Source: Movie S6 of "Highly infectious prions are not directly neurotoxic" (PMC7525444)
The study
The authors purify infectious prions of the RML strain from the brains of sick mice, apply them or crude brain homogenates to cultured mouse neurons, and use live imaging and fixed-cell staining to test for toxic effects.

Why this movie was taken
It is one of a set of time-lapse recordings comparing treatments. Primary cortico-hippocampal neurons from embryonic day 17 FVB mice, 10 days in culture, received purified RML prions (10^6.7 infectious units/ml) mixed into uninfected wild-type (Prnp+/+) mouse brain homogenate at a brain concentration of 10^-4. The mixture was added after 20 h of baseline recording. A companion movie shows the same homogenate without prions. Single panel, label-free phase contrast (IncuCyte S3, 20× objective), greyscale, no fluorescent marker. Images were taken every 4 h; the printed clock runs from 0d 0h to 3d 20h. Printed scale bar 100 µm.

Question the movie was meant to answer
Do the neurites and neuronal cell bodies change after this mixture is added, compared with the baseline period, and if so how and when?

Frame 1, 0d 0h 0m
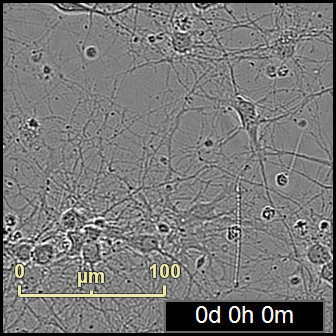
Cortical and hippocampal neurons from embryonic mouse brain, 10 days in culture, have wired themselves into a network, and this frame records it 20 h before any brain material is added. Each living neuron depends on its soma for protein and membrane supply, and on microtubule transport to keep axons and dendrites intact. Neurites therefore tend to report stress early, by beading, fragmenting or retracting, sometimes before the soma dies. These neurons should also carry PrPC, the normal prion protein that infectious prions can convert to misfolded forms. The experiment asks whether purified RML prions in uninfected brain homogenate injure this network. Because homogenate might itself be harmful, this movie alone cannot assign any damage to prions; the companion without prions is needed.

At baseline the network is well established. Fine neurites cross the cell-free areas and converge on clustered somata, several with a discernible outline and granular interior, while one large cell extends several thick, tapering processes, as a neuron would. Most neurites run continuous. Some dark beads along them, and scattered compact, granular round bodies that are probably dead cells or remnants, show that the culture already carries some loss, so later damage must be judged against this background. Without markers, glia cannot be excluded.

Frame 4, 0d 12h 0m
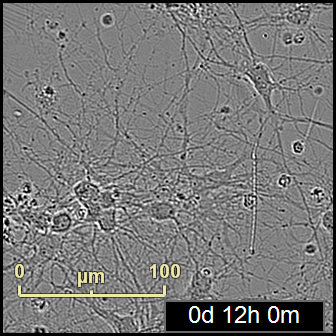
Before any brain material arrives, the network keeps its cells while it rearranges its wiring. The large multipolar neuron and most of the clustered somata persist in the same relationship to one another; one clustered soma turns more angular as processes fan out beneath it, so the cells remain anchored. The neurites are less fixed. Some fine paths no longer match the earlier frame, and longer, more distinct processes now run into the soma cluster and down from the large neuron. In similar mouse hippocampal cultures, total neurite lengthening is complete by day 10 (PMC9184462), but single branches can still shift, and bundle as axons adhere to one another, which is probably what is happening here, though focus may exaggerate the thickening.

I see no widespread fragmentation. A compact body beside the cluster becomes more granular, consistent with a dying cell or remnant breaking down, but the debris flanking the cluster mostly entered view as the field shifted, so it does not show new death. Remodelling with low-level loss is therefore the baseline for judging treatment.

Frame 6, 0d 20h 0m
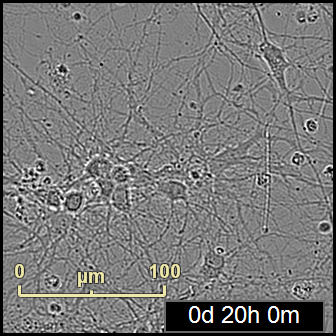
The untreated network reaches the 20 h addition point still intact and still remodelling. The large multipolar neuron and the clustered somata remain anchored. The faint soma just beyond the cluster does not migrate either, though the processes beneath it become prominent at 16 h and fade again by 20 h. The large neuron's thick side process also becomes much less distinct. Part of the process thickening I described at 12 h was therefore probably focus or short-lived shape change, not lasting bundling.

One fine neurite in the sparser area can no longer be traced by 16 h. In cultured neurons, single branches often retract like this while others grow, and most paths here remain continuous, so I see no network-wide fragmentation. The compact bodies persist in place, as adherent remnants would, and the extra debris along the lower edge came into view as the field shifted. Prion toxicity cannot explain any of this: only sustained loss beyond this turnover would suggest a treatment response.

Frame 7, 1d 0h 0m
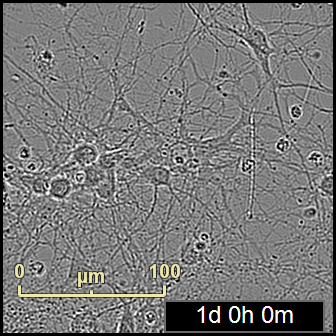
In the first image after addition, the network is still connected, so four hours of prions plus homogenate have not caused abrupt, culture-wide loss. The large multipolar neuron and most of the clustered somata persist. The faint soma just beyond the cluster keeps its branched process, now more sharply defined, while a neighbouring process fades. The large neuron again shows a distinct thick side process, supporting focus or short-lived shape change rather than permanent loss at 20 h.

One exception is a different cell, a rounded, granular soma farther out in the sparse area, which had kept its outline up to 20 h. It is replaced by a compact, dark, haloed body amid granules, beside the small body already there. The cell has probably condensed and died, but debris settling on it could look similar. Nearby, a granular remnant has disappeared, probably dislodged by liquid addition. One probable death resembles earlier low-level loss, and without the companion movie it cannot be attributed to prions.

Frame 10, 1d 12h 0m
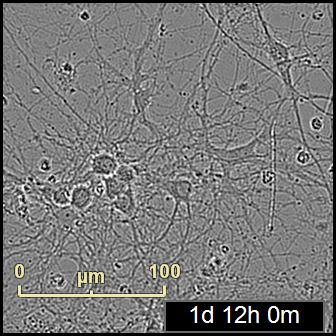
Sixteen hours after addition, the network still holds together, but the large multipolar neuron shows a possible first sign of trouble. Its soma stays well defined through 1d 8h, then becomes fainter and more granular by 1d 12h, while a long process that had seemed to merge with it now runs past as a separate straight line. Shape change or early breakdown of the soma could explain this, as could focus, so persistence matters.

Elsewhere, the soma beside the cluster remains anchored and now shows two long, continuous processes, which argues against general neurite collapse. Most clustered somata also persist. In the sparse area, the cell that condensed by 1d 0h does not recover: its compact dark, haloed body stays in place with granules beside it, and no soma outline returns. A condensed corpse left attached fits this better than debris briefly covering a living cell. Damage remains local and cannot be assigned to prions.

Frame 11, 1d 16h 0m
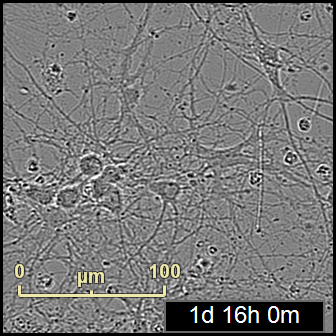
Twenty hours after addition, the network keeps rearranging without collapsing, but the large multipolar neuron still looks altered. Its soma remains granular and poorly outlined for a second frame, which makes a passing focus change less likely and favours real change in the cell body. The thick processes meeting there still run continuously, so if the soma is failing, its neurites have not yet fragmented; some may also belong to other cells.

Most clustered somata stay anchored but change shape: the uppermost has a smoother, rounder rim, while its neighbours lose distinct outlines along a bright shared edge. The outermost soma stretches away from its rounder neighbour, as a cell shifting its adhesions or being pulled might. About 50 µm beyond the uppermost soma, among fine neurites, a pale, granular cell body with a broad process becomes recognisable; it could be a motile glial or precursor cell. The soma beside the cluster keeps one long process while the other becomes harder to follow, as in earlier fluctuations. This remains local change beside baseline-like remodelling, with no clear prion effect.

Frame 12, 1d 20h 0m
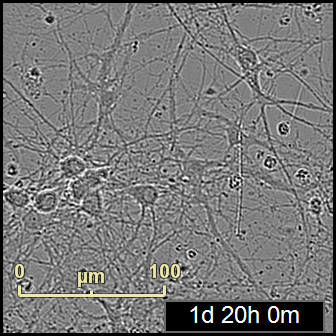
Twenty-four hours after addition, the network is still rearranging processes rather than dismantling them. A broad process now runs diagonally through the sparse area beyond the soma beside the cluster, where only fine neurites could be followed four hours earlier. Because a thinner straight process lay close to this line at 1d 8h, widening, bundling or return to focus is likelier than rapid extension along its roughly 70 µm; its pale, wide shape would also fit a glial process. The pale cell beyond the uppermost soma stays in place with its broad process extended away from the cluster.

The large multipolar neuron's soma regains a rounded edge, though it remains granular, and its thick processes stay continuous. This weakens my earlier suggestion of lasting soma breakdown and favours reversible shape change or focus. The two outermost clustered somata also show clearer, haloed rims, and the outermost slides a few micrometres farther from its neighbour, so it is detaching or being drawn along rather than fixed. Rounding can be an early stress response, but intact outlines and surrounding neurites give no sign of death. No prion effect emerges.

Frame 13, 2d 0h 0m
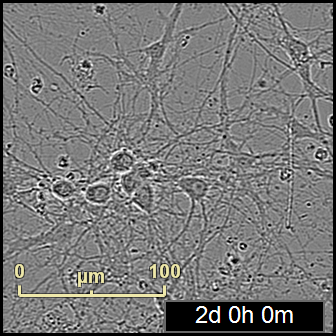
Twenty-eight hours after addition, a small cell moves through a network that is otherwise holding. The pale cell beyond the uppermost soma now has a compact, angular body about 25 µm farther from the cluster, along the same broad process. If it is one cell, it covered roughly 6 µm/h, which fits a glial or precursor cell pulling its body along a leading process. In the sparse area, the broad diagonal process can no longer be followed as a wide strand; only a thin, irregular path remains, so a process that spread and withdrew, or a bundle that separated, fits better than growth.

The soma beside the cluster has a clearer outline and keeps two long, unbroken processes, so it still supports its neurites. The clustered somata have sharper, haloed rims, and the uppermost looks slightly smaller. The outermost now sits about 24 µm from its rounder neighbour, against about 14 µm at 1d 12h, so it has migrated or been towed while intact. The large multipolar neuron loses its rounded edge again while its thick processes persist, favouring fluctuation over breakdown. No prion effect is evident.

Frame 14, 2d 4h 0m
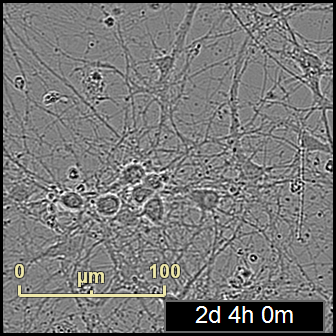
Thirty-two hours after addition, the soma beside the cluster keeps its body while its processes become hard to see. The cell has much the same size, and a round nucleus with a dark spot, probably its nucleolus, remains visible, so the soma is not shrinking or breaking up. Its two long processes are another matter: one can no longer be followed and the other only in part. No obvious row of fragments marks their former paths, which fits retraction, displacement or slightly softer focus better than degeneration.

The loss is not general. A neighbouring diagonal process, previously thin, persists and looks thicker, perhaps through bundling, and the thick processes around the large multipolar neuron remain continuous. The small cell that moved away from the cluster now stays put, still with its broad process. Among the clustered somata, one becomes rounder with a complete halo, two that shared a bright edge now have separate outlines, and the uppermost turns more granular. These are possible stress signs, but not clear death, and no prion effect emerges.

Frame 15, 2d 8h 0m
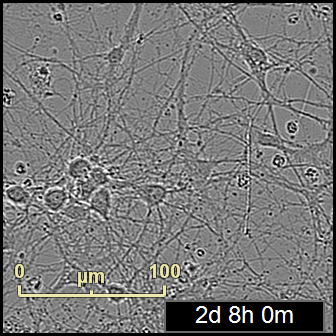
Thirty-six hours after addition, the soma beside the cluster shows its wiring again. Its outline is clear, and several long, branching processes fan out from it, one running well into the sparse area. A degenerating cell would be unlikely to rebuild such an arbor in four hours, so the processes were probably displaced or out of focus at 2d 4h, perhaps with some quick regrowth.

The clustered somata also fluctuate. The one with a complete, round halo becomes angular again, so its rounding was reversible. A smaller neighbour loses its outline and leaves only an indistinct granular area, and the uppermost soma's rim becomes incomplete. These two may be shrinking or being covered by neighbours, and need following. Beyond them, the small mobile cell persists as a compact, stellate body at the end of its broad process, now moving little.

Elsewhere the diagonal process thins, but most paths stay continuous. The extra compact bodies in the sparse area mostly entered as the field shifted. No sustained treatment response is evident.

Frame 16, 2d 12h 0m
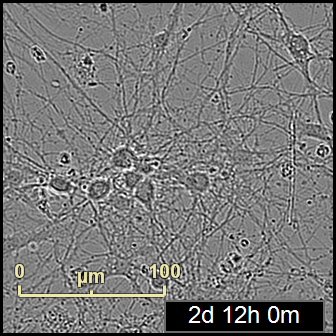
Forty hours after addition, the network still supports its cells, but beading in the sparse area beyond the soma beside the cluster needs following. Dark granules now line a path there, where a short, thick process ran four hours earlier. Local swelling and fragmentation would fit, since blocked axonal transport can produce beads, but settled debris or softer focus could too. Several larger bodies nearby include the dark remnant of the cell that condensed by 1d 0h, which has stayed in place.

The soma beside the cluster stays anchored, yet its outline softens and its long process into that area is hard to trace. It has faded and returned before, so this is not yet degeneration. Conversely, the rounder clustered soma has more distinct branching processes, and a small soma outline is again visible among its neighbours, weakening my suggestion of shrinkage there. The large multipolar neuron also shows a clearer outline and continuous thick processes. Change remains mixed and local, without a clear prion effect.

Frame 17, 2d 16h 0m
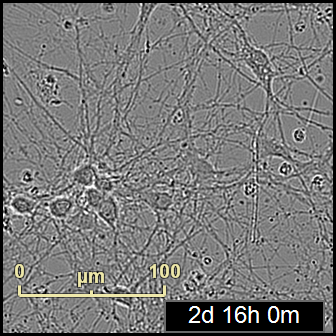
Forty-four hours after addition, the network is still adjusting branches locally without dismantling itself. The beading in the sparse area has not spread: granules remain along the lower part of that path, but a continuous diagonal process now runs through its upper end. Settled debris or local swelling therefore fits better than an advancing wave of fragmentation.

Beyond the uppermost soma, the small mobile cell body is gone from where it sat at 2d 12h, and its broad process gives way to narrower strands. It has probably moved out of view along that track or flattened; no cluster of fragments marks its place, so death is less likely. The rounder clustered soma is sharply outlined but loses the clarity of one of its two branching processes, which could be retraction or focus. A neighbouring soma again shows the bright, straight lower border it had at 2d 0h and 2d 8h, probably from recurring changes in shape or tension.

The large multipolar neuron again loses its clear outline and looks narrower and more granular, yet its thick processes stay continuous. The extra round bodies beyond it mostly entered with the large field shift. No treatment-wide injury is evident.

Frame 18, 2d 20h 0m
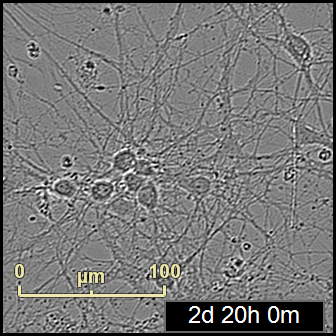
Forty-eight hours after addition, the clustered neurons change shape while their network stays connected. The soma with the bright, straight lower border loses that edge and becomes rounded, so any tension behind it was short-lived. The uppermost soma also becomes rounder, with a more complete rim. Cytoskeletal or adhesion changes could cause this, and mild stress is possible, but earlier rounding here reversed and focus can sharpen rims.

These cells are not dismantling their neurites. A process descending from the rounder clustered soma is easier to trace, and the diagonal process in the sparse area is darker and more distinct, perhaps through bundling. Granules beside that process persist without obvious spread, further weakening progressive fragmentation. The large multipolar neuron regains a clearer outline and keeps continuous thick processes, repeating its fluctuation. Granular material next to the outermost soma mostly entered with the field shift. No sustained injury is evident.

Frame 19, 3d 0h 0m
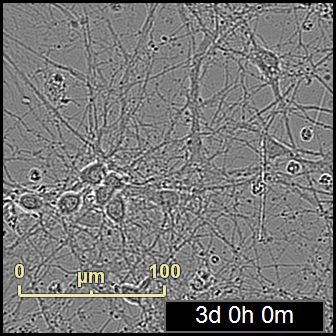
Fifty-two hours after addition, the clustered neurons are changing shape again without losing their anchorage. The soma that had just rounded regains a bright, thick border that now continues into a descending process, so it is probably pulling or flattening against its neighbours, as at 2d 16h. The faint soma beside the cluster turns from round to angular with a bright upper edge, and a dark, wavy process from the upper cluster becomes easier to follow.

The mesh beneath these cells looks less orderly, with more dots and short segments, and the diagonal process loses its darkness but still runs through. Early beading of fine neurites would fit, but so would a focus change; spread or persistence would decide. Below the mesh, a cell shows a bright, folded edge where the label partly hid a rounded outline, possibly contraction or membrane ruffling. The large multipolar neuron turns granular again while its thick processes stay continuous. General collapse is still absent.

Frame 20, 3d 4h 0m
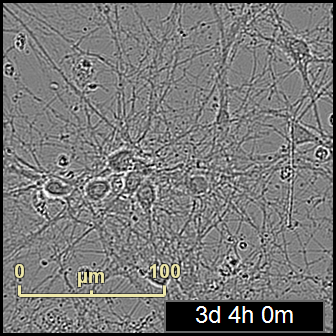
Fifty-six hours after addition, the clustered neurons change shape again while staying anchored, but the fine mesh beneath them has not recovered its order. Dots and short segments persist there for a second frame, which makes a passing focus change less likely and slightly favours early beading or settling debris. At the lower end of the sparse area's diagonal process, more granules gather where it had run through, and its continuity is harder to follow; local swelling or breakage would fit. Other fine neurites there still cross unbroken, as does the diagonal process below the outermost somata.

The soma that had regained a thick border loses it and now has granules at its lower edge, while the upper somata become more granular and less distinct. The rounder soma gains a fuller halo, and the outermost one elongates with a bright lower rim. These could be stress signs, but similar changes have reversed. The large multipolar neuron remains granular. Fine-neurite injury is now more plausible locally, though not established or attributable to prions.

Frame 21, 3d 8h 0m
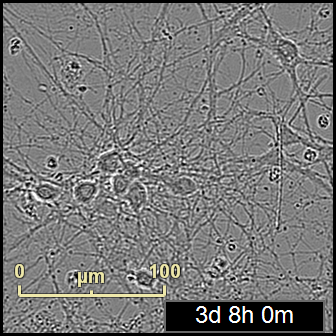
Sixty hours after addition, the network is still remodelling, and the case for spreading neurite injury weakens. In the sparse area, the granules gather into a tighter group while an unbroken diagonal process runs beside them. That suggests debris or local swelling near a surviving path, so my suggestion of breakage at 3d 4h now looks less likely.

The fine mesh beneath the clustered somata remains dotted for a third frame. More short segments lie just below the rounder soma, the process descending from its neighbour is hard to trace, and a path farther below looks beaded. Local degeneration remains possible there, although some fine neurites still cross.

The clustered cells stay anchored: the rounder soma turns angular, a small neighbour regains a clear outline, and the next gains a broad curved rim, consistent with reversible shape change. The large multipolar neuron also regains its outline and keeps continuous thick processes. Below the mesh, the folded-edged cell now shows a compact, granular, haloed body; it may be contracting or dying, though the label previously hid much of it. No culture-wide injury is evident.

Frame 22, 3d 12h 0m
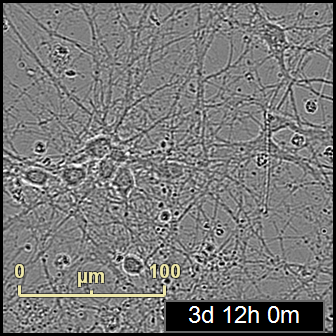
Sixty-four hours after addition, cell breakdown has become more likely at the edge of the sparse area. A compact, haloed body about 8 µm across appears where no matching body lay four hours earlier, and dark granules form a broken trail above and below it, past the soma beside the cluster. Because this body and the nearby granules lie within the previous field, the shift did not bring them in. They could be apoptotic fragments or a beaded process, perhaps from a thin cell hard to see before, but detached debris settling there would look similar.

Granules also multiply around the dark remnant of the cell that condensed by 1d 0h, so I was too quick at 3d 8h to weaken the case for local injury: old remnants may be breaking up, or neurites beside them beading. The soma beside the cluster loses its clear outline, though nearby long neurites remain continuous. The folded-edge cell now has a complete round rim around a granular soma, favouring rounding over death. Most clustered somata and the large neuron's thick processes persist, so damage remains local and not attributable to prions.

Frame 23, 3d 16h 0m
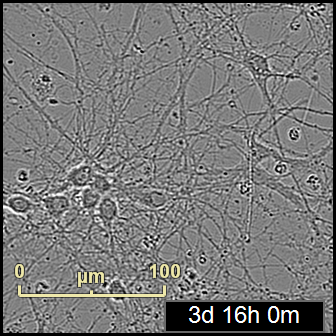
Sixty-eight hours after addition, the small body at the edge of the sparse area is breaking up, while the cells around it hold. Its haloed, rounded form is replaced in the same place by a loose clump of dark granules. An apoptotic fragment disintegrating would look like this, as would adherent debris falling apart. The soma beside the cluster regains a clear outline and interior, so its fading at 3d 12h was probably focus or a reversible change in shape, not early death.

Most clustered somata are also more distinct. The uppermost shows a rounded internal structure, probably its nucleus, and the one that had the broad curved rim now has a complete oval outline, arguing against general cell-body degeneration. The soma I have called rounder is the exception: it flattens and loses much of its lower rim, so it needs following. Fine neurites still cross the sparse area and the large multipolar neuron keeps continuous thick processes. The granules beside the old remnant persist, though the label hides their lower part, so their spread cannot be judged. Injury remains local, without a clear prion effect.

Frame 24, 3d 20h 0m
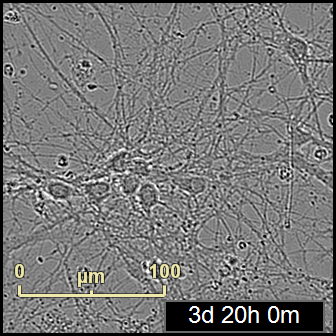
Seventy-two hours after addition, the network is still alive and connected, and the recording ends without general neurite loss or cell-body collapse. The outermost soma, the soma beside the cluster and the clustered one with the oval outline remain recognisable and in place. The rounder soma stays flattened, with a rim clearest along its upper side, but its interior is intact, so it may have spread rather than failed. The uppermost one turns granular and its probable nucleus is harder to see, a change that has reversed before. The large multipolar neuron also looks granular, with its thick processes still continuous.

Local injury persists. The granules beside the remnant in the sparse area remain scattered, and long neurites pass beside them unbroken. The loose clump near the soma beside the cluster persists like a remnant. The mesh beneath the cluster looks more dotted than at 3d 0h, so mild beading remains possible. Extra debris beside the outermost soma and along the lower edge mostly entered with the field shift.

Over three days, then, this field shows turnover and probably a few local losses, resembling baseline more than a sustained toxic response. Subtle synaptic or slower injury would escape this imaging, and comparison with homogenate alone is still needed.

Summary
Cortical and hippocampal neurons hold this network together through mostly anchored somata whose protein and membrane supply sustains axons and dendrites, while fine branches shift, retract and bundle. From 0 to 20 h, before addition, neurites already rerouted beside compact remnants of probable dead cells. After prions plus homogenate were added, one rounded soma in the sparse area probably died: by 1d 0h a condensed dark body replaced it, and that remnant stayed to the end. Most other cells persisted. Clustered somata repeatedly rounded, became angular and recovered. The soma beside the cluster lost sight of its processes at 2d 4h while its nucleus stayed visible, and had a branching arbor again at 2d 8h. A small cell moved about 25 µm through the network between 1d 20h and 2d 0h. The large multipolar neuron fluctuated from 1d 12h onward and ended smaller-looking and less sharply outlined than at 0 h, although processes around it remained continuous. From 3d 0h the mesh beneath the cluster became more dotted, granules multiplied beside the old remnant by 3d 12h, and a small body broke up by 3d 16h. At 3d 20h, recognisable somata and long neurites still formed a connected network.

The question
Neurites and somata change throughout, but I see no sustained, field-wide deterioration over 72 h after addition. Branch rerouting precedes treatment, and most later shape changes reverse. In the companion recording of the same homogenate without prions (Movie S2), somata are also lost around 1d 0h, the network again survives, and beads vary over a similar range, so the local loss here needs no prion explanation. In contrast, in the movie of infected brain homogenate (Movie S1), the local alignment of neurites falls by about a quarter within 8 h and dark fragments double by 1d 12h; here that alignment does not fall. The movie therefore argues against rapid, general toxicity of these prions to neurites and cell bodies. The dotted mesh and the large neuron's altered outline leave mild injury possible, and one label-free field per treatment cannot exclude subtle damage: in other work, purified prion protein made dendritic spines retract within 24 h, before dendrites changed (PMC4881977).

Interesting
1. The outermost clustered soma relocates. It lies about 14 µm from its rounder neighbour through 1d 12h, then about 24 µm away by 2d 0h, and stays out to the end. Neurite tension may tow it, or it may migrate. Confidence is moderate to high for the move, low for the cause. Labelled nuclei, tracked before and after laser-cutting a process, would test this.

2. A small stellate cell with a broad process is recognisable beyond the cluster from 1d 16h, shifts about 25 µm outward by 2d 0h (roughly 6 µm/h), stays until 2d 12h and is gone at 2d 16h. It could be a motile glial or precursor cell. Confidence is moderate for movement, since 4 h gaps leave two cells possible, and low for identity. Frequent imaging, then GFAP, IBA1 and MAP2 staining, would distinguish these.

3. Compact remnants persist for days, notably the granular body beside the straight, unbranched line below the large neuron (0d 0h to 3d 20h). That line keeps its position throughout, so it is probably a scratch or fibre, not a neurite. Phagocytic clearance may be weak because microglia are scarce. Confidence is high for persistence, low for cause. Adding labelled microglia and timing debris removal would test it.

